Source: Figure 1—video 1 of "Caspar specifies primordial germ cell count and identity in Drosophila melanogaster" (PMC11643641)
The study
The authors ask what Casp, the fly orthologue of human FAF1 and known from immune signalling, does in the early embryo when supplied by the mother. They compare embryos laid by control mothers with embryos laid by casp mutant mothers.

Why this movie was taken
It is the control (w1118) of a set of three time-lapse movies; the other two show embryos from casp mutant mothers. One live embryo is filmed in a single panel by bright-field (transmitted light) on an inverted confocal system at 20X. There is no fluorescent marker; grey levels are transmitted light only. The chorion was removed, the vitelline membrane left intact, and the embryo covered in halocarbon oil. A single constant focal plane was imaged every 5 min for about 8 h; the printed clock runs from 00:00 to 08:15, read as hours:minutes. According to the paper, filming starts at the cellularization stage. Scale bar 32 µm.

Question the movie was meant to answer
What visible changes in shape and tissue position does a control embryo go through over these hours, and when, as a reference for the mutant embryos?

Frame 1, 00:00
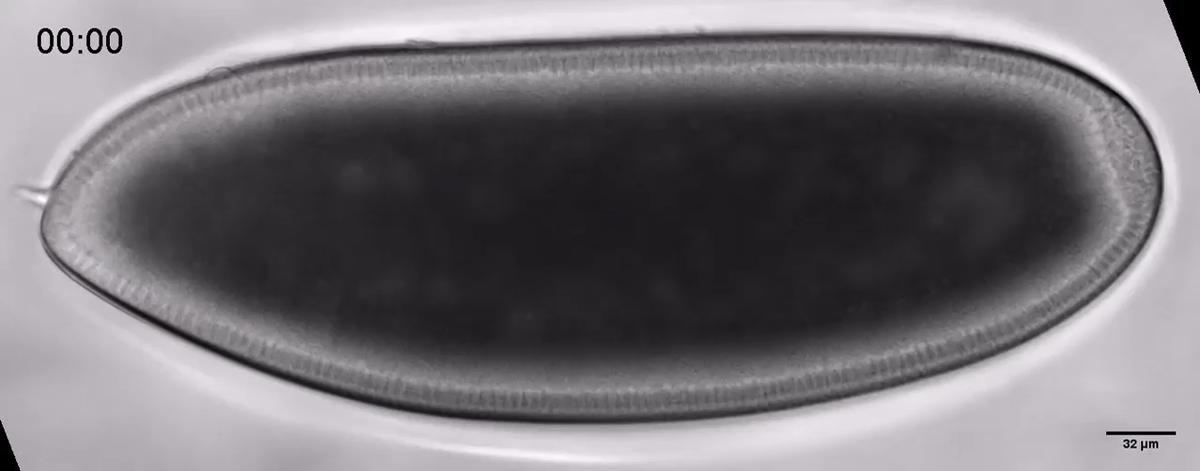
The fly embryo is turning from a syncytium into an epithelium. After thirteen rounds of nuclear division without cytokinesis, about 6,000 nuclei are known to lie beneath the surface. Plasma membrane then grows inward between them, fed by vesicle traffic, with actomyosin at the furrow tips eventually closing the cell bases. Here the peripheral layer is already a regular palisade of tall, narrow units reaching about 15 µm below the outer surface, probably the elongating nuclei with cytoplasm between them. A faint, thin line crosses the palisade at about 8–9 µm, probably the front of the furrows. They would then reach only partway along the nuclei, so cellularization is in an early phase and the cell bases are still open. Clear, yolk-poor cytoplasm lies beneath this layer, and light-scattering yolk makes the core opaque.

The micropyle projection marks the anterior pole. At the opposite end, a granular cap between the vitelline membrane and the blastoderm is probably the pole cells, the germline precursors, which form before the somatic cells. The flatter side is probably dorsal and the more convex side ventral. No furrow or fold interrupts the sheet, so gastrulation has not visibly begun.

Maternal products drive much of this stage while the zygotic genome takes over. This control embryo has normal maternal Casp, and its sequence and timing of tissue movements will be the reference for embryos from casp mutant mothers.

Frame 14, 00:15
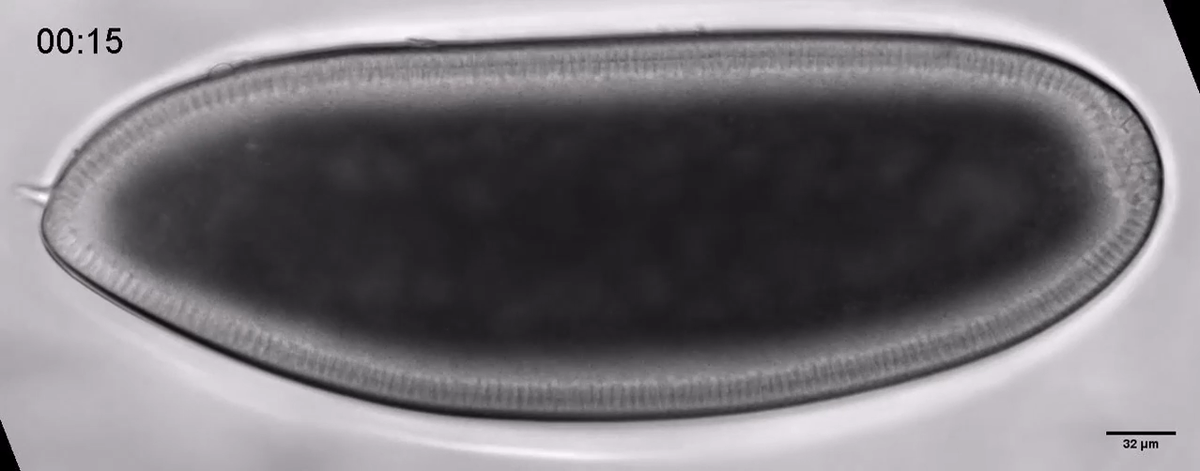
The blastoderm furrows are advancing slowly while the nuclei beneath the surface still lengthen. The fine line inside the palisade sharpens and sinks from about 8–9 to 11 µm below the outer surface, only about 0.2 µm/min, and the palisade's inner edge deepens from about 15 to 17 µm. The line is probably the furrow front, where lateral membranes pass the elongated nuclei, with vesicle traffic supplying membrane. It still lies well short of the nuclear bases, so the cells remain open to the yolk. This pace fits the slow first phase of cellularization; in other studies a faster phase follows, which depends on zygotic transcription at the earlier cycles where this was tested [PMC5786337].

At the posterior pole, the probable pole cells still sit outside the somatic layer. The yolk margin beneath them changes from a nearly flat face to a rounder one, perhaps because cytoplasm and yolk are being redistributed as the layer grows.

No ventral, cephalic or posterior fold has appeared, so the control embryo has not visibly begun gastrulation by 00:15.

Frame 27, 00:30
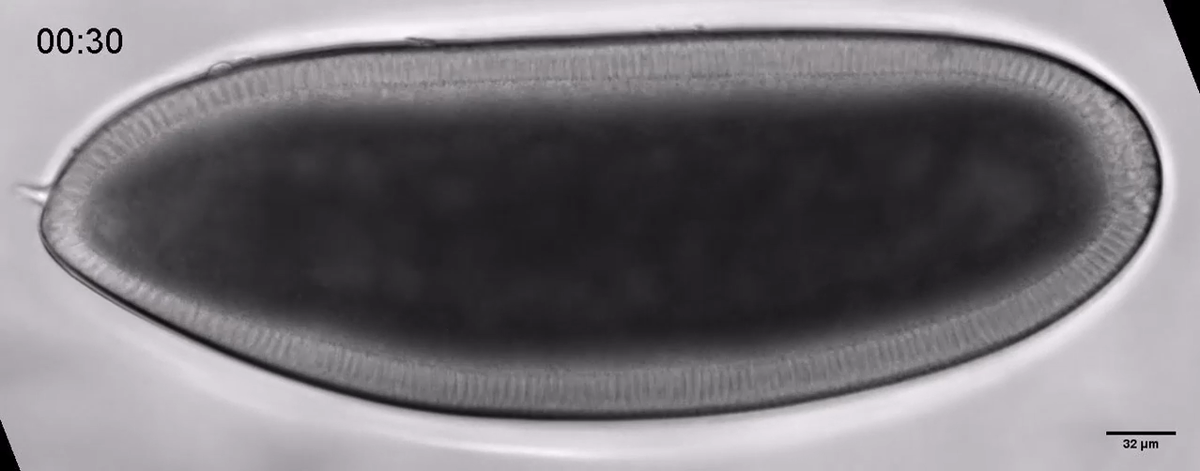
The blastoderm cells are lengthening faster as cellularization passes from its slow to its fast phase. On the dorsal side, the furrow front moves inward from about 11 to 19 µm below the surface, speeding up from roughly 0.3 to 0.7 µm/min, and lateral cell boundaries run almost all the way down to it. By 00:30 it passes the former inner edge of the palisade, so the furrows have probably cleared the nuclear bases. In other studies the fast phase reaches more than twice the peak rate of the slow one [PMC5786337]. Actomyosin is known to gather at the membrane tips there, though the line itself reports only their position.

The deepening cells take in the clear cytoplasm beneath them. Little remains on the ventral side, while a granular strip persists dorsally below the front. At the anterior pole the yolk advances by about 8 µm toward the cell layer, probably filling space as cytoplasm is redistributed and incorporated into cells.

The dorsal front still lies above clear cytoplasm, so basal closure is not expected yet. The probable pole cells remain at the posterior, and no fold marks gastrulation.

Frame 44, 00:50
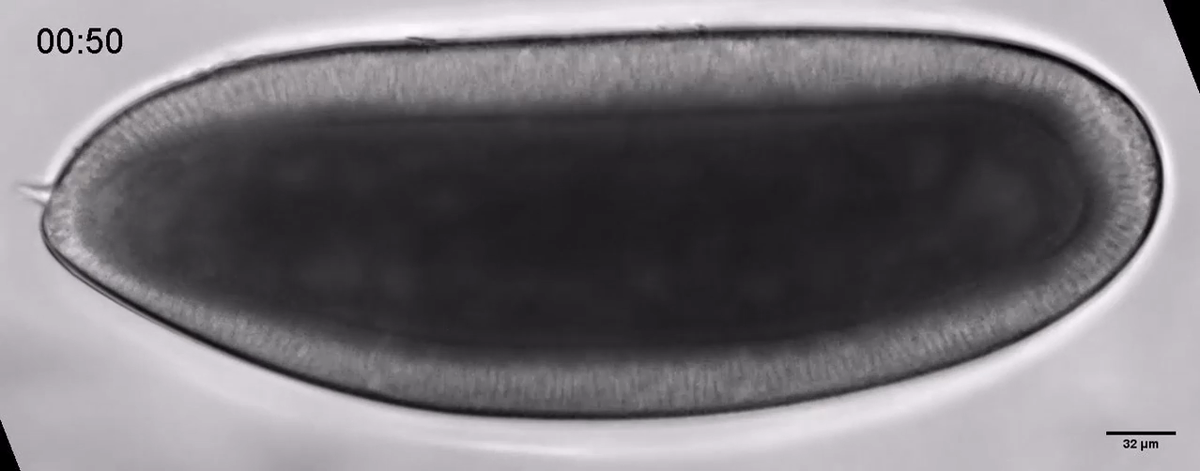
The somatic cells pass through fast cellularization and come close to finishing it. On the dorsal side, the furrow front reaches the yolk margin by about 00:40 and continues into the yolk's outer rim, ending about 36 µm below the surface. It therefore nearly doubles its depth in 20 min, at roughly 0.9 µm/min. The ventral front runs slightly ahead at 00:35 but slows sooner, reaching only about 33 µm, so the cells differ in height around the circumference.

By 00:45 a smooth line inside the yolk runs along both flanks and around the posterior. It is continuous with the advancing front, so it is probably the boundary between the cell bases and the yolk sac. The dark band outside it suggests that the cells have enclosed some yolk-rich or lipid-rich cytoplasm. Actomyosin rings are known to close the bases at about this point, but closure itself is not resolved here.

The neat palisade then becomes grainy and less regular, especially mid-dorsally. Nuclei may be leaving their shared level, or lipid droplets may be redistributing, as early gastrulation approaches. At the posterior pole, columnar somatic cells become distinct beneath the probable pole cells. No distinct fold is visible, and any movement of the pole cells remains uncertain.

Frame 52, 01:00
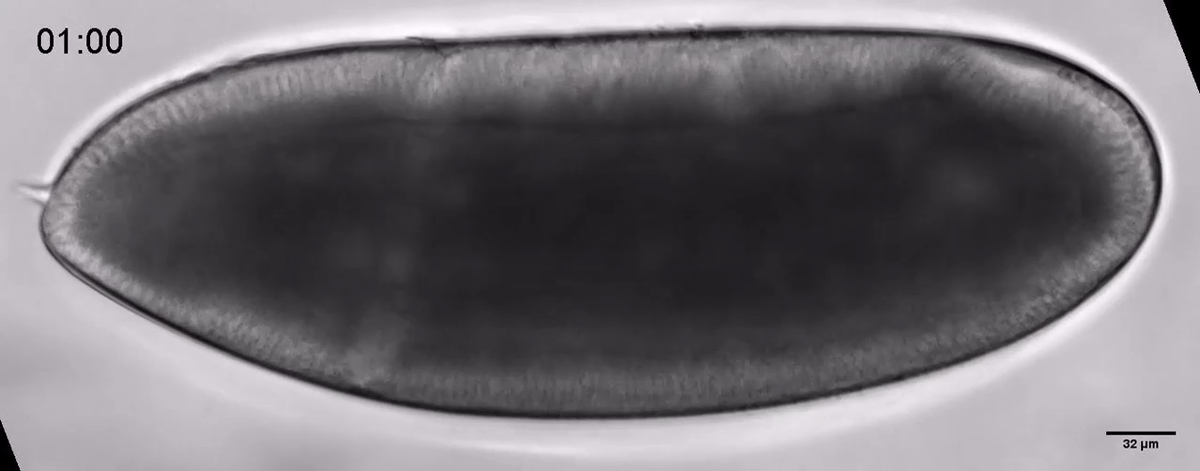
Gastrulation has begun, with the new epithelium bending in several places within 10 min. About a third of the way back from the anterior pole, a pale oblique band crosses the yolk between small dorsal and ventral indentations. This is probably the early cephalic furrow: in other studies, Eve and Buttonhead specify rows of cells that shorten and pull the sheet inward [PMC12527948]. It is faint by 00:55 and clear at 01:00.

At the dorsal posterior, the epithelium flattens and leaves a widening gap under the vitelline membrane. Round pole cells become distinct behind it and seem to start shifting dorsally. This is probably the posterior midgut plate forming, where Torso and Fog signalling is known to drive actomyosin-based apical constriction.

A paler mid-dorsal patch may be an incipient transverse fold. The clear ventral layer thins and its inner edge blurs, compatible with mesoderm invagination, but no ventral furrow is resolved. The dorsal furrow front gains its last few micrometres by 00:55, so the end of dorsal cellularization overlaps the first bending of the sheet.

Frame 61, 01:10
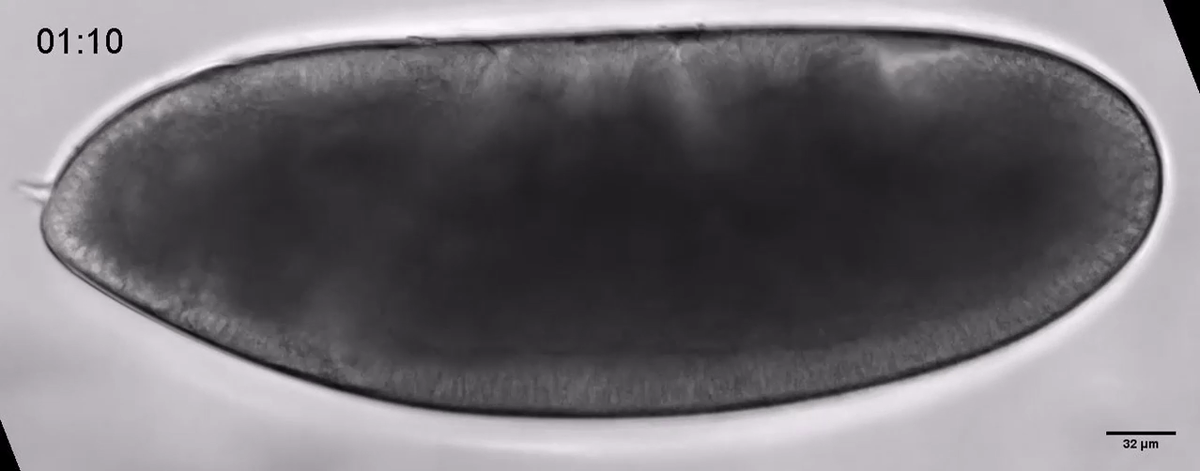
The control embryo has entered rapid germband extension, with the posterior midgut plate swinging from the posterior pole onto the dorsal side. The hollow at its front deepens and moves forward, about 25–30 µm between 01:05 and 01:10 alone. At 01:05 round pole cells ride just behind it, supporting their identity. By 01:10 they cannot be distinguished, so entry into the pocket or loss from focus are both possible. A brief gap at the posterior pole is filled by epithelium by 01:10, probably germband arriving from the ventral side. In other studies, Myosin II-driven cell intercalation lengthens the germband, while the invaginating midgut pulls on it [PMC4636290].

The mid-dorsal patch has become a true transverse fold, with a surface notch and a pale cleft reaching into the yolk, and it shifts forward. A second, shallower pale dip lies about 45 µm ahead of it, without a clear notch. These are probably the posterior and anterior dorsal folds, which in other studies form at two set places under anterior–posterior patterning [PMC4636290]. The cephalic furrow tilts: its dorsal indentation moves back by roughly 25 µm, its ventral end slightly forward. The dorsal epithelium between cephalic furrow and midgut therefore shortens. Ventral furrow formation remains unresolved.

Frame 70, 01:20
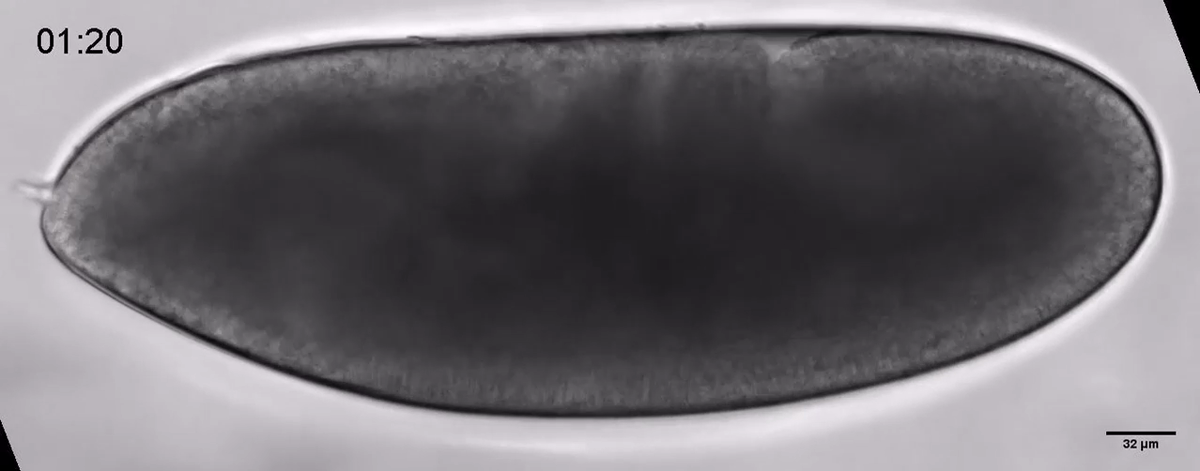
The germband keeps extending rapidly, carrying the posterior midgut invagination forward along the dorsal side. The front wall of the midgut pocket advances about 30 µm by 01:15 and another 20 µm by 01:20, slowing slightly. Its wide hollow narrows to a small gap over a steep-walled pale recess, while grainy epithelium closes up against the vitelline membrane behind it. The pocket is therefore probably folding inward as it travels. Small rounded cells at its rear rim could be pole cells, but gut-primordium cells would look similar.

The dorsal epithelium ahead is being compressed: the distance from cephalic furrow to midgut falls from roughly 175 to 100 µm. The cephalic furrow's dorsal end shifts back about 25 µm and blurs, while the transverse fold moves slightly forward and turns more upright. In other studies, the presumptive amnioserosa flattens and is displaced laterally here.

The ventral cells lose some of their regular striping, perhaps through intercalation or rounding for mitosis; individual cells cannot be followed.

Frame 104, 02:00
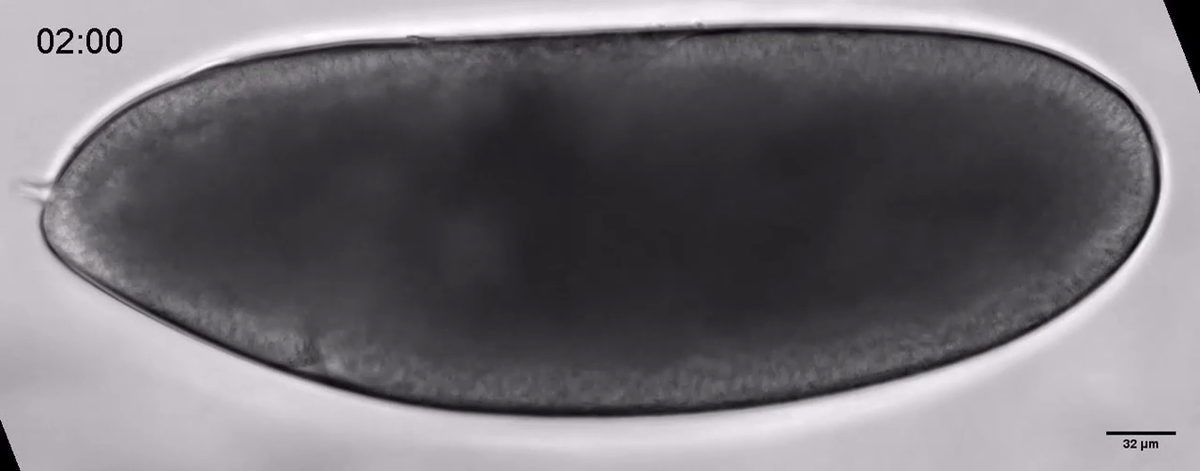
The germband is still extending substantially, but its movement is slowing and the midgut pocket is closing. Tissue behind the pocket moves forward by roughly 65–95 µm in 40 min, at about 2–4 µm/min at first and under 2 µm/min by 02:00. The rim of the posterior midgut pocket advances about 13 µm in the first 5 min but only about 35 µm over the next 35 min, and nearly stalls after 01:50. Germband is therefore converging on the pocket and is probably rolling into it; the surface gap shrinks to a slit, consistent with the midgut primordium being internalised. Pole cells are not resolved. In other studies, cell intercalation drives most of the fast phase, and oriented divisions contribute later.

The mid-dorsal transverse fold fades by 01:30, so it was transient. Between head and midgut, dark yolk then approaches the dorsal surface and shifts forward. From about 01:25 the pale tissue on its head side, probably including the inner part of the cephalic furrow, reverses its backward tilt and swings forward by about 45 µm. The overlying amnioserosa is probably thinning: in other studies its tall cells flatten and elongate as the germband advances [PMC11234378]. Yolk displacement alone could contribute.

Ventrally, about a quarter of the way back from the anterior pole, a notch appears by 01:30 and persists as a small cleft, continuous with the ventral end of the cephalic furrow and so perhaps its remnant. The grainy ventral layer looks thicker, compatible with ectoderm over spreading mesoderm. Dorsally, germband cells behind the slit regain fine striping, probably re-elongating after rounding for division.

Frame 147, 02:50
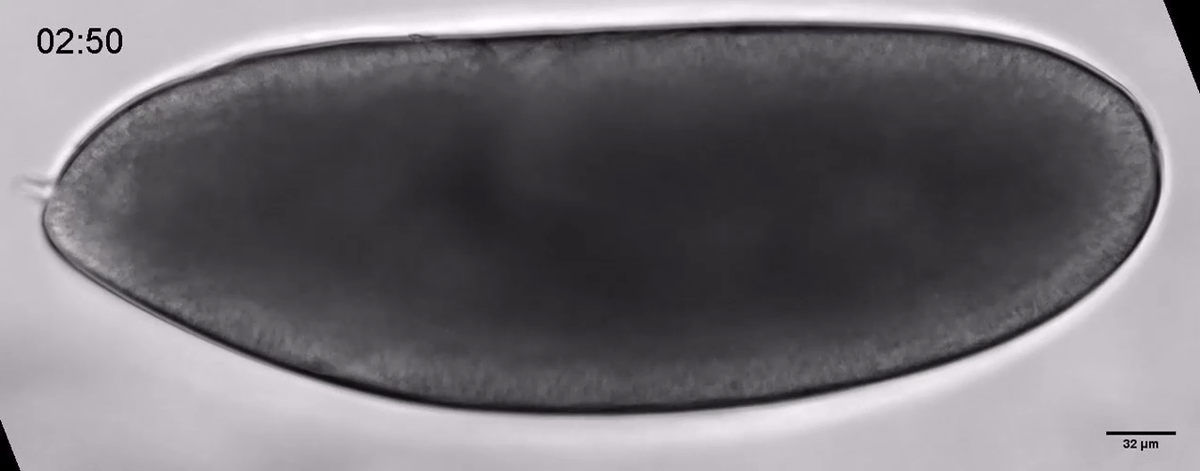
The germband is completing its slow extension, and its tip now nears the back of the head. Dorsal germband tissue moves forward by about 45 µm in 50 min, slowing from nearly 2 to about 0.6 µm/min. Pale tissue at its leading end pushes the dark yolk column about 20–25 µm forward. From 02:30 it also reaches deeper: by 02:50 a pale mass, bounded in front by that yolk, extends some 50 µm in beneath a small, oblique dorsal cleft. This cleft is new and lies well ahead of the earlier midgut slit, which stayed in place and faded by about 02:35. The pale mass is probably internalised posterior midgut, perhaps with hindgut primordium following. In other studies, the midgut walls lose epithelial order at about this stage; that and the pole cells are not resolved here.

The ventral notch flattens to a shallow dent by 02:40, so that fold has largely unfolded, as expected for a cephalic furrow remnant. The ventral epithelium becomes more evenly striped in places, supporting re-elongation after division. Neuroblasts are known to leave the ectoderm around now, but none can be identified. No segmental grooves or germband retraction are visible yet.

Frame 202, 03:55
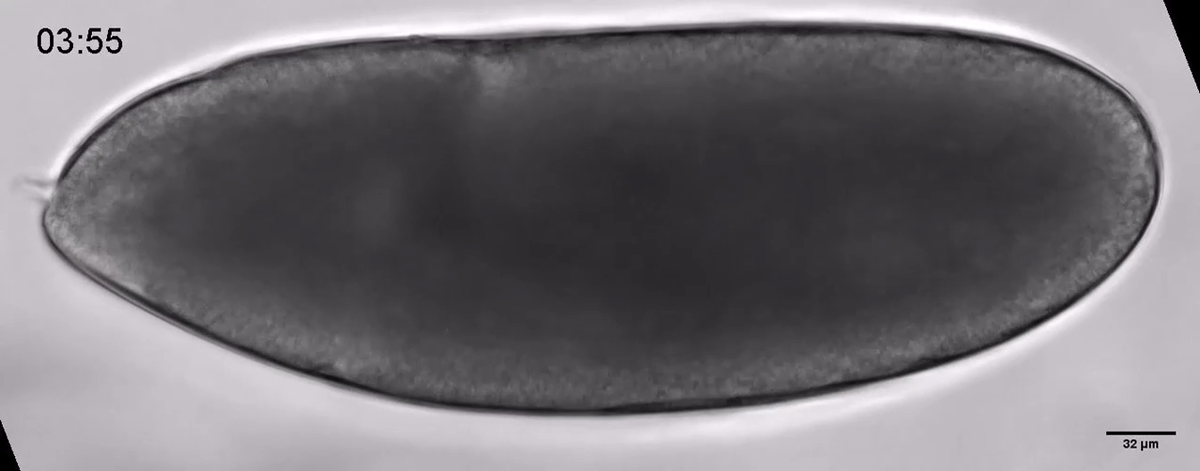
The germband reaches near full extension, and the visible change shifts from long-range transport to local remodelling. Dorsal tissue creeps forward by a further 15–20 µm, mostly before 03:30, and has almost stopped by 03:55. Its tip stays just behind the head: the dorsal cleft barely moves, while the pale tissue behind it shifts forward by only about 10–15 µm. From 03:10, and clearly by 03:30–03:55, a compact wedge of pale cells forms under the cleft. This is probably the germband tip folding in around the hindgut opening, although amnioserosa at its edge could contribute.

A diffuse pale patch in the yolk behind the head becomes gradually clearer, narrowing the dark yolk column between it and the posterior gut mass. It may be the anterior midgut primordium growing inward, but it is out of focus and could be yolk rearrangement.

The ventral and posterior layers lose their regular striping and become grainy, as expected if ectodermal cells divide again and neuroblasts leave; neither is resolved. A small ventral dent persists about a quarter of the way back, either the flattened cephalic furrow remnant or an early groove between mouthpart segments. No regular segmental grooves or germband retraction are visible.

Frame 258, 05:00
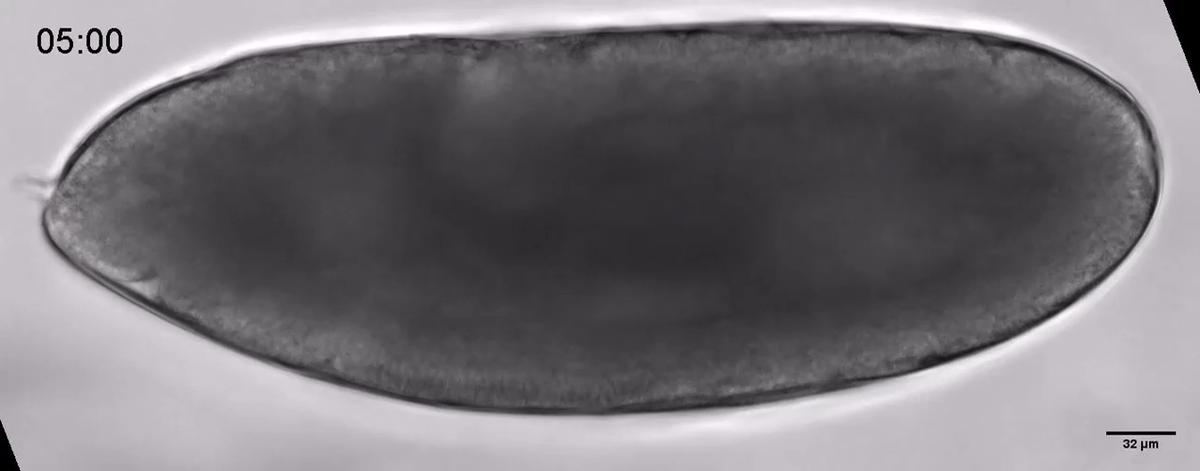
The germband still holds near full extension while surface tissues begin to fold locally. Its tip and the dorsal cleft stay behind the head, and the pale wedge only softens, so retraction has not visibly begun.

The head ectoderm draws inward near the anterior ventral surface: a small indentation appears by about 04:15 and is a distinct oblique cleft by 05:00. This is probably the stomodeum, the foregut opening, although a groove between head lobes could look similar. Over the germband, the dorsal surface becomes uneven, with a small notch near the posterior end. These may be early parasegmental grooves or tracheal pits, which other studies place at this stage, but no regular series is resolved. Mid-ventral cells regain fine striping, compatible with re-elongation after division.

Inside, the pale patch behind the head broadens, while a posterior patch and a faint streak parallel to the ventral layer emerge. Growing midgut or mesoderm could be displacing yolk, but these are out of focus, and yolk rearrangement alone remains possible.

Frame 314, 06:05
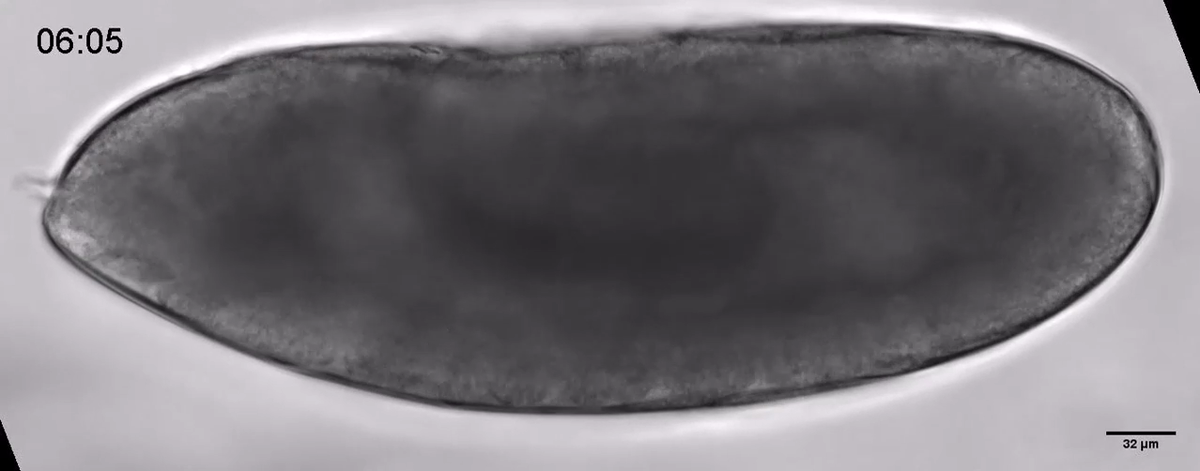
The embryo continues shaping organs with its germband still extended, and the dorsal surface now begins to deform. From about 05:20 the surface just behind the head cleft sinks away from the vitelline membrane, and by 06:05 a shallow hollow about 7 µm deep spans roughly 110 µm. The germband there may be thinning or being pulled inward as segmental furrows form and cells prepare for retraction. However, dorsal tissue farther back shows almost no net movement, and the pale tissue under the cleft drifts gradually headward by about 10–15 µm, opposite to retraction, which has therefore not visibly begun. Notches come and go dorsally without forming a regular series.

The anterior ventral cleft loses its crisp outline by 05:10, but from about 05:45 a longer, darker oblique cleft lies deeper inside, some 40 µm long by 06:05. This is probably the stomodeum elongating inward as the foregut, although a shift in what the focal plane cuts could contribute. Mid-ventral striping weakens gradually and unevenly, perhaps through division or neuroblast delamination.

Inside, pale patches behind the head and toward the posterior become clearer, while dark yolk curves around the probable posterior gut mass. Growing midgut and mesoderm could be reshaping the yolk, but their boundaries remain unresolved.

